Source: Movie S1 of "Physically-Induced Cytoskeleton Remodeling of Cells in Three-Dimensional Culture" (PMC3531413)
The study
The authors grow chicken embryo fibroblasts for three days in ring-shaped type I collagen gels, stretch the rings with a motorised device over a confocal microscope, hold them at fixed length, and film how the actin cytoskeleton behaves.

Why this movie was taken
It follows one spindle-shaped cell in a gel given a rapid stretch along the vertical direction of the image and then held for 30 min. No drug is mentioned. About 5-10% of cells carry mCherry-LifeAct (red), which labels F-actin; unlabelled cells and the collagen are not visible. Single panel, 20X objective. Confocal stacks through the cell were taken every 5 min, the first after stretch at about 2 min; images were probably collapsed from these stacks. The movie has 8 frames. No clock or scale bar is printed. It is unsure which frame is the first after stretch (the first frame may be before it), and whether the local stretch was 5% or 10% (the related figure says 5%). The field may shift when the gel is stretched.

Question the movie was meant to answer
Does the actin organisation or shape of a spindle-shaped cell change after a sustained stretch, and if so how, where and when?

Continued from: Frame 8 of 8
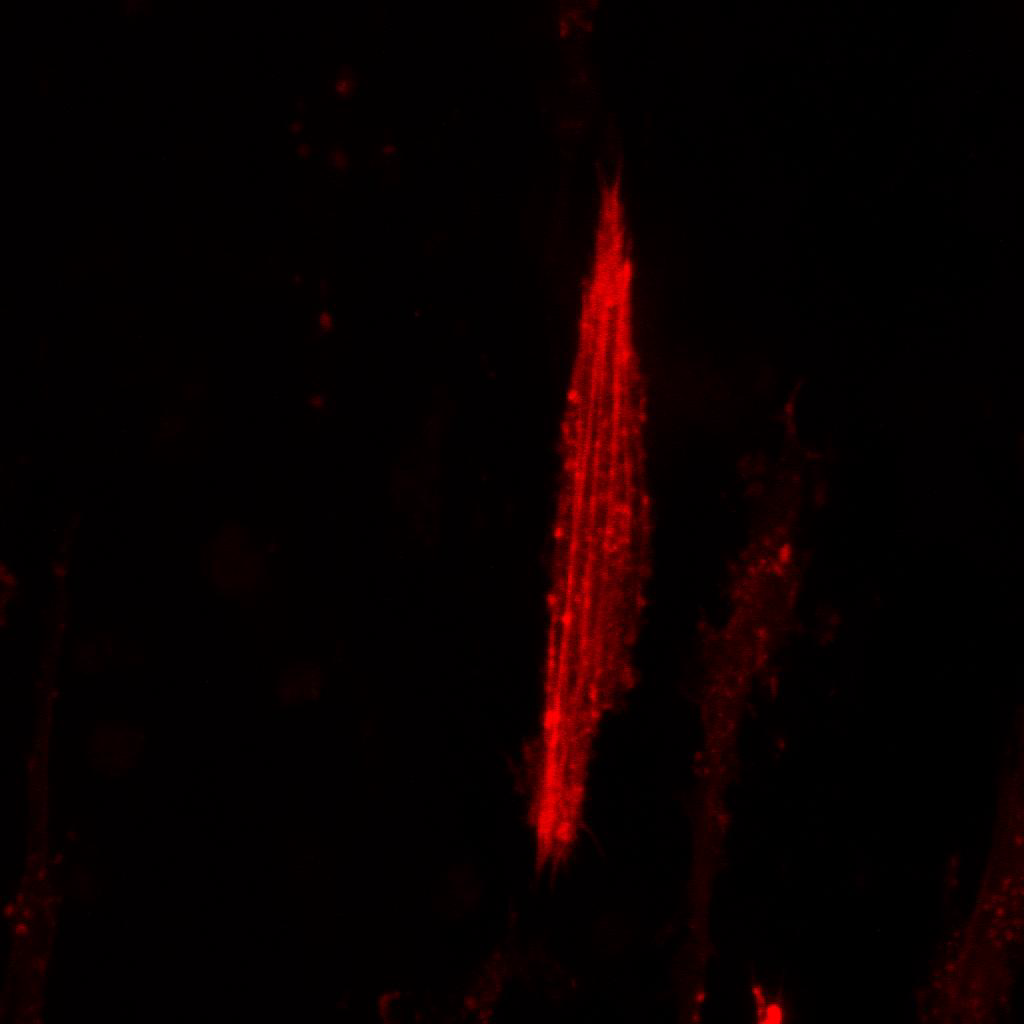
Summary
Fibroblasts grip collagen through adhesions and pull through bundled actin. Between frames 1 and 2 the surrounding landmarks moved apart by about 5% along the stretch axis, so the stretch fell there and frame 1 is pre-stretch. If frame 2 is at about 2 min, frame 8 falls near 32 min. Actin features inside this spindle cell separated by about as much as its surroundings and its tips by about 3-4%, as if its attachments carried it along with the gel. It then shortened through the hold, by about 2-3% per interval from the first one and perhaps more slowly in the last, with both ends drawing in. It ended about 16% shorter than in frame 2, 13-14% shorter than in frame 3, and clearly shorter than before stretch. Fine spikes left beyond the actin-dense ends are probably retraction fibres. Inward movement was greatest in the tapers and near zero in the mid-body. The straight lengthwise F-actin bundles persisted in every frame, while puncta and flank protrusions appeared and vanished between stacks. Myosin pulling on bundles while tip adhesions slipped would explain this, but neither myosin nor adhesions were labelled.

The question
Partly answered. Shape changed: the cell lengthened with the gel (frames 1 to 2), then retracted from both ends (frames 3 to 8). Actin organisation changed little: the parallel bundles kept their alignment, with no visible breakdown. LifeAct became brighter per area later, but the cell's total signal was flat from frame 4 to 8, and the one rise before that (frames 3 to 4) was shared along the whole cell and by some out-of-focus cells. Gathering of existing actin into a smaller outline explains this better than reinforcement. The bundles' apparent sharpening after frame 1 coincided with a change in depth or settings. In isolated bladder muscle cells given a brief stretch and release, F-actin fell by about half at once and recovered within 5 min [PMC2917357]; a similar early loss here could have been partly over by about 2 min and cannot be excluded. The movie cannot show that stretch caused the retraction: one unstretched cell in the same study (Movie S2) also shortened, by about 8% end to end over its eight frames, whose spacing is not given.

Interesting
1. The cell retracted while its surroundings held their stretched spacing. From frame 3 to 8 background landmarks did not converge (change within about 0.5%), whereas the cell lost 13-14%. The neighbour's thin upper tip also barely moved, although the bright actin patch in its body shifted steadily away from that tip. This favours retraction by the cells themselves over general gel recoil; fairly sure, though collagen right beside the cell is unseen. Imaging collagen by reflection, with myosin inhibition and matched unstretched controls, would test it.

2. The cell shortened without widening; if anything its mid-body narrowed by several percent, and its projected area fell by about a fifth from frame 2. It may have thickened in depth or lost volume; fairly sure of the outline, unsure of the cause. A volume dye with full stacks would tell, and sarcomere-like markers could show whether bundles shorten within the tapers or slide inward.

3. An actin-rich cluster on the upper flank was present in frame 3, reduced by frame 5, prominent in frame 6 and collapsed to small spots by frame 7, at nearly the same site. The authors describe similar processes and F-actin accumulations ("reservoirs") coming and going before stretch in another cell (Movie S2), so this may be ordinary turnover. It could be a recurrent protrusion at a collagen contact, or blebbing; low confidence at 5-min sampling. Faster imaging with membrane and adhesion markers would distinguish these.

